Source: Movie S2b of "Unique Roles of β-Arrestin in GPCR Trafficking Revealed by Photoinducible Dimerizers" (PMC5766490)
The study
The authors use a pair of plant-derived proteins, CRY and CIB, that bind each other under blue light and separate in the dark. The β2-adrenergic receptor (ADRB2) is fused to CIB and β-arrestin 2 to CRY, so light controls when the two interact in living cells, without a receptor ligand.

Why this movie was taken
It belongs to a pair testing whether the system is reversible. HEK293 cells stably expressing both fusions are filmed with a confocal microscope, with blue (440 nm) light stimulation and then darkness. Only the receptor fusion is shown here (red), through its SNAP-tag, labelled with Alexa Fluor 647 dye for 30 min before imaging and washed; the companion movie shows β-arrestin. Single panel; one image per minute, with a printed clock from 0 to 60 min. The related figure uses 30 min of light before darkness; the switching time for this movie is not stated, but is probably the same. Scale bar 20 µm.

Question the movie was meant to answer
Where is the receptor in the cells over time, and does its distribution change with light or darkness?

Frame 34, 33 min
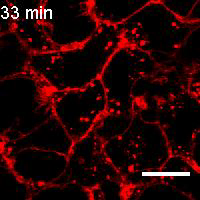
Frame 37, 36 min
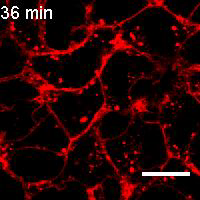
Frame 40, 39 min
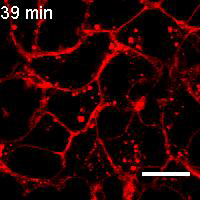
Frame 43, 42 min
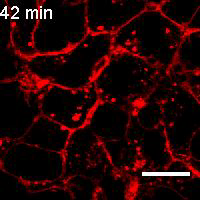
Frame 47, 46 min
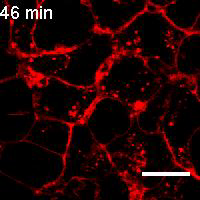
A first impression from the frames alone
The endosomal pool outlasts arrestin release, then drops after a delay. Seen: bright puncta stay prominent through 42 min, then become finer and fainter from 44 to 53 min. From the notes: arrestin is half released by 36-37 min and at its floor by about 45 min, while the compact receptor share stays at 8-9% to 41 min and falls to 5-6%. Inference: receptor exit may need most of the arrestin gone (a threshold), or a slow sorting step may follow arrestin release. That would make endosomal arrestin a brake on sorting, separable here from ligand and receptor activation. Dispersal into unresolved spots and degradation remain possible.

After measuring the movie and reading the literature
Receptor spots fade after arrestin has left
In one filmed field of cells, arrestin leaves the internal compartments within minutes of the presumed light-off, while receptor spots fade gradually over about 20 minutes, a lag that ordinary receptor recycling could explain without a special brake.

What cannot be tested comes first. This is one field, one optical plane and one light-off. No other movie shows the receptor after light-off, and nothing here measures return to the surface.

Blue light ties β-arrestin to an unliganded β2-adrenergic receptor and drives it into endosomes. The first reader saw receptor spots outlast arrestin and then drop after a delay, and suggested that arrestin is a brake that must be mostly released.

The lag is real in this field. The two movies are the same cells in register. At 39-42 min a larger fraction of receptor than arrestin spot signal remains in 16 of 16 image tiles. Half-fall is near 37 min for arrestin and 47 min for receptor, a difference of 9 min (95% 2-13). On receptor spots, arrestin contrast falls threefold by 42-44 min while receptor contrast holds. Large spots later give way to fine ones.

The delayed drop is not confirmed. Across the field receptor signal has already fallen to 0.82 by 39-42 min (95% 0.71-0.97), and a step fits worst in 5 of 5 measures. Against this, 6 of 16 tiles had not fallen by then, and the onset time is poorly fixed (28-47.5 min).

Mechanism is inference. A pool refilled by arrestin-dependent endocytosis and emptied at a constant rate fits the dark phase at about 0.06/min (95% 0.04-0.11), compatible with the 0.09/min used for this receptor in HEK293 cells. A graded brake fits equally well. A brake needing nearly all arrestin gone is worse in 280-283 of 300 resamples, so it is disfavoured but not excluded. The full-course fit favoured gated exit, because of how the spots accumulate in light.

Darkness is a plausible cause: receptor puncta persist in continuous light in the Fig 5a stills, and Mdm2 spots vanish after dark in S3b but persist in S3a. Limits are apparent per-frame scaling, moving cells and a 24% fall in membrane ridge pixels. ELISA recovery is only 75% to 80% in an hour, so dispersal without return may contribute.

The paper says dissociation triggers recycling and shows the lag in Fig 3a without comment; it never plots receptor spots in the dark. Arrestin off, then recycling, is the known order for ligand-driven receptors. I judge this a new instance of known behaviour. What is left is an apparent exit rate in one field, worth repeating with varied light-off times, volumes and a surface label.

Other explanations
Probabilities are for the main cause and, with the 58% above, sum to 100%.

1. Dispersal or fragmentation into fine carriers without surface return: 18%. For: large spots become fine ones and faint counts fall little; small ELISA return. Against: none directly; untested.

2. Arrestin brake with a LOW threshold (most arrestin must leave first), the first reader's main idea: 10%. Against: exit only below 10% or 25% arrestin fits the dark phase worse than constant exit in 5 of 6 metrics and in 280/300 and 283/300 tile resamples. For: those intervals include zero (SSE difference -0.06 to 0.56; -0.03 to 0.29), one metric (s1.8/thr20) prefers the 10% version, the rise in light favours gating, and 6 of 16 tiles hold to 42 min. Disfavoured, not excluded.

3. Cell movement or changed optical section: 8%. For: ridge pixels down 24%, central cell enlarging. Against: strongest-spot loss (21 -> 2) is far larger.

4. Lysosomal degradation: 3%. Fig 4: lysosome overlap is low (about 0.1) at 30 min of light and rises with longer light.

5. Bleaching or display: 3%. Per-frame scaling hides absolute loss, but uniform bleaching would not lower spots relative to membrane.

Not separable within the best explanation: graded brake versus constant exit (SSE difference median 0.002, constant better in 193/300). Thresholds at 50-90% bound (exit once arrestin begins to leave) are also not separable (222, 141 and 162 of 300).

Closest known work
Nearest: PMC5766490 (source, opened). Same system, same field in Fig 3a, and it already claims that dissociation triggers recycling. Left as new: the measured time course of receptor spots against arrestin in this one field (lag about 9 min; apparent rate about 0.06/min).

PMC2798957 (opened, passages): β2AR model in HEK293; recycling 0.09/min, internalised receptor dephosphorylated after arrestin dissociation, recycling with or without dephosphorylation. Same order and similar rate; ligand-driven, no imaging.

PMC3521152 (opened, passages): TRH receptor review; after ligand removal arrestin affinity falls, receptors are dephosphorylated and gather in Rab4 recycling endosomes. Same order; depends on phosphorylation, which the source paper did not detect after light.

PMC4720441 (opened, passages): formyl peptide receptor needs arrestin to leave recycling endosomes, the opposite role.

PMC3924264 (not opened, abstract opening only): β2AR and LHR sort through different endosomes.

My searches found no other light-controlled arrestin-removal measurement of receptor exit; the search covers open-access titles and abstracts only.

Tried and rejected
- Plateau-then-step: worst of five shapes in 5 of 5 measures; field value at 39-42 min below 29-32 in 98.7% of resamples, though only 10 of 16 tiles.
- Low-threshold brake: worse in 5 of 6 metrics and about 94% of resamples; not excluded.
- Full-course fit favouring a gated exit: rests on the rise; vanishes in the 24-60 min fit. Reported as evidence against constant exit.
- Tile half-times and compact-object share: too noisy to decide.
- Misregistration: best shift zero. Figure/movie mismatch at 50 min: panels agree by eye.
- Detector check: it recovers the visible rise of both channels in light and the visible arrestin collapse.

